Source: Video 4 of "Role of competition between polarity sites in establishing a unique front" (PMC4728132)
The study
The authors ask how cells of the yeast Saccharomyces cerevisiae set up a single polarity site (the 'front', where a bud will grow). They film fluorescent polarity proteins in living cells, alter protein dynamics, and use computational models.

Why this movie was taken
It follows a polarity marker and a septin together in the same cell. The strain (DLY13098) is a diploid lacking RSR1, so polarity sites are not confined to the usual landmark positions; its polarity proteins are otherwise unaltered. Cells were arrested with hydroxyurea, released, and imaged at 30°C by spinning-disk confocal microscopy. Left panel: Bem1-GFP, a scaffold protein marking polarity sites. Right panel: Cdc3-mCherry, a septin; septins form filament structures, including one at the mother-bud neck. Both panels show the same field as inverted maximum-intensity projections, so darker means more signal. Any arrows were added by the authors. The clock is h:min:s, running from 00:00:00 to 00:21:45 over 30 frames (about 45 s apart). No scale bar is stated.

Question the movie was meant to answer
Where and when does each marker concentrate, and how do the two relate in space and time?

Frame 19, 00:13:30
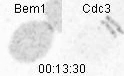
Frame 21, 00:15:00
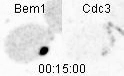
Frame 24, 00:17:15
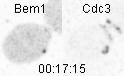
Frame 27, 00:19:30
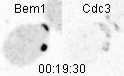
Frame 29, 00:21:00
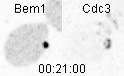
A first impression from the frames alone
The front goes off and re-ignites at the same cortical place, the first time with no visible Bem1 or septin mark. Seen: Bem1 is absent at frames 18-19 (00:12:45-00:13:30), and Cdc3 shows nothing above background at the site. Bem1 then returns at frame 20 about one cluster width from the end of the cell's own old septin ring, as before. After a second trough (frame 25) it returns there again, this time inside a persistent septin patch. Known: without Rsr1, landmarks should not steer Cdc24, and a purely self-organising cluster that has fully dispersed has no reason to return to one place. Inference: something unlabelled, such as Cdc42-GTP, effectors or scaffolds, exocytic membrane or local wall change, keeps a memory first. Septins may take over that role later. Chance, or a site bias set by the neck, remains possible with one cell.

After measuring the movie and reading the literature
Yeast bud site vanishes, then relights in place
In one yeast cell the protein patch marking the future bud fell to about background for two frames and then reappeared close to the same spot once cell rotation is corrected; flickering in place is already known for such cells, and what holds the place was not tested here.

What is missing comes first: the cause of the return was not tested and cannot be in these movies. There is one near-complete disappearance, in one cell, with no third marker, no perturbation and no many-cell null.

A budding yeast cell builds one cluster of polarity proteins where the bud will grow. In this cell, which lacks the landmark-reading GTPase Rsr1, the winning cluster went out and came back close to the same place. Bem1 excess fell from 9095 to 2733 to zero, stayed out for two frames, then returned at 1699 and 11338. At frames 18-19 the centred site equals control disks, but the best nearby disk is marginally above the highest control, so a few per cent may remain. Sharp neck septins and z-projection argue against lost focus. The cell turns about 13°; measured from its own old septin ring, the cluster re-formed about 1 px from where it died, with a realistic error of 2-3 px in a 46-px cell.

Three corrections narrow the claim. Faint septin was at the site at frames 14-17 before the first return. It is clearly at background only at frame 19; a nearby disk at frame 18 exceeds controls. And the second trough kept some Bem1 and a septin patch, so it cannot show a septin role.

Complete disappearance occurred in 0 of 4 other movies. Partial dips with in-place recovery occurred in 3 of 5 cells there, one judged by eye. In one of them, Video 2, Bem1 falls to about 7% while the vesicle marker Sec4 stays near full, and Bem1 recovers about 2 px from the Sec4 peak. That names a candidate for the first reader's 'something unlabelled', but it is another cell, Sec4 is saturated, Bem1 never fully left, and vesicles at losing sites do not save them.

The kind of behaviour is known. The authors' caption says the winner fluctuates; their text mentions oscillation or disappearance with polarization elsewhere, attributed to inhibitory phosphorylation of Cdc24. Okada et al., the nearest paper opened, cite rapid in-place oscillations in rsr1Δ. The primary source, Howell 2012, could not be read. Figure 2G appears to show this cell but skips the gap.

I conclude that the dip and close return are real and that negative feedback probably caused the dip. Whether the place was kept by downstream material (about 40%) or by undetected residual Bem1 or Cdc42 (about 35%) is open; neck bias and chance are less likely but not excluded. This is a new case of a known kind.

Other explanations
1) Residual sub-threshold Bem1/Cdc42 seed, no separate memory. For: best-disk Bem1 at f18-19 marginally exceeds control maxima; all partial dips in Videos 1-3 and the second dip here keep a remnant. Against: centred disks are at control level. About 35%.

2) Standing bias from the division site. For: the site lies about 10 px from the old ring end, and Bem1 also lights at the neck at f19-20 and f27. Against: the first competitor formed at the far pole; a neck bias predicts the neighbourhood, not the same spot. About 15%. Not testable with one cell.

3) Chance. My estimate: return within 3 px about 0.4% on a uniform sphere of radius 23 px, about 2% if confined to within 20 px of the neck; one event, chosen after looking. About 5%.

4) Septin memory. For: faint septin at f14-17 and a possible trace at f18. Against: background at f19; septins are proposed to destabilise clusters through GAPs. About 4% for the first return. At the second return septin is present but so is Bem1, so no role can be assigned.

5) Focus, z-range or duplicated-frame artefact. Against: z-projections, sharp neck septin, no repeated frames. About 1-2%.

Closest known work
Nearest opened: PMC3730058 (Okada 2013). It states that negative feedback generates 'rapid in-place oscillations of the Cdc42 cluster (Howell et al., 2012)' and travelling waves (Ozbudak 2005) in rsr1Δ. Same background and phenomenon. Its own result: with compromised exocytosis Cdc42 nearly disappears and reappears outside the septin cap. What is left as new here: one near-complete Bem1 loss with the return position measured against the cell's own septin ring, and one cell in which Sec4 stays through a deep Bem1 dip.
Howell 2012 (Cell): primary source, not read; a guessed PMC id was not in the collection. It may already contain full dips, so novelty is unverified. Kuo 2014: not found by search.
PMC5536948 (Witte 2017; opened): rsr1Δ diploids; oscillatory accumulation treated as known; two sites with active Cdc42 but Bem1 not detected at two sites at once. No re-ignition test.
PMC7328677 (review; opened): delayed negative feedback gives oscillating or wandering Cdc42; actin depolymerisation destabilises the cluster.
PMC3577668 (opened): diploid Cdc42-GTP polarization by cues; different question.
PMC11259211 (abstract only): fission yeast Cdc42 returns to fixed ends, needing endocytosis; different organism.

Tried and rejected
Image-frame return distance (6 px) rejected because the cell rotates about 13°. Ring fits at f15-16 rejected (contaminated). Simple maxima at frames 11-14 rejected because author arrows enter the box. Absolute peak intensities rejected (saturated). Video 1 maximum at f14 rejected (falls on a label), leaving a by-eye dip only. Sec4/Bem1 sums before f15 of Video 2 rejected (arrows). 'No septin had been at the site before the first return' rejected: faint Cdc3 at f14-17. 'Septin absent at both f18 and f19' narrowed to f19 only. 'Second trough also full' rejected: Bem1 above background at f25. Video 6 viewed in alternate frames, not measured. Not runnable here: perturbations, 3D placement, a many-cell null, a second marker in Video 4.

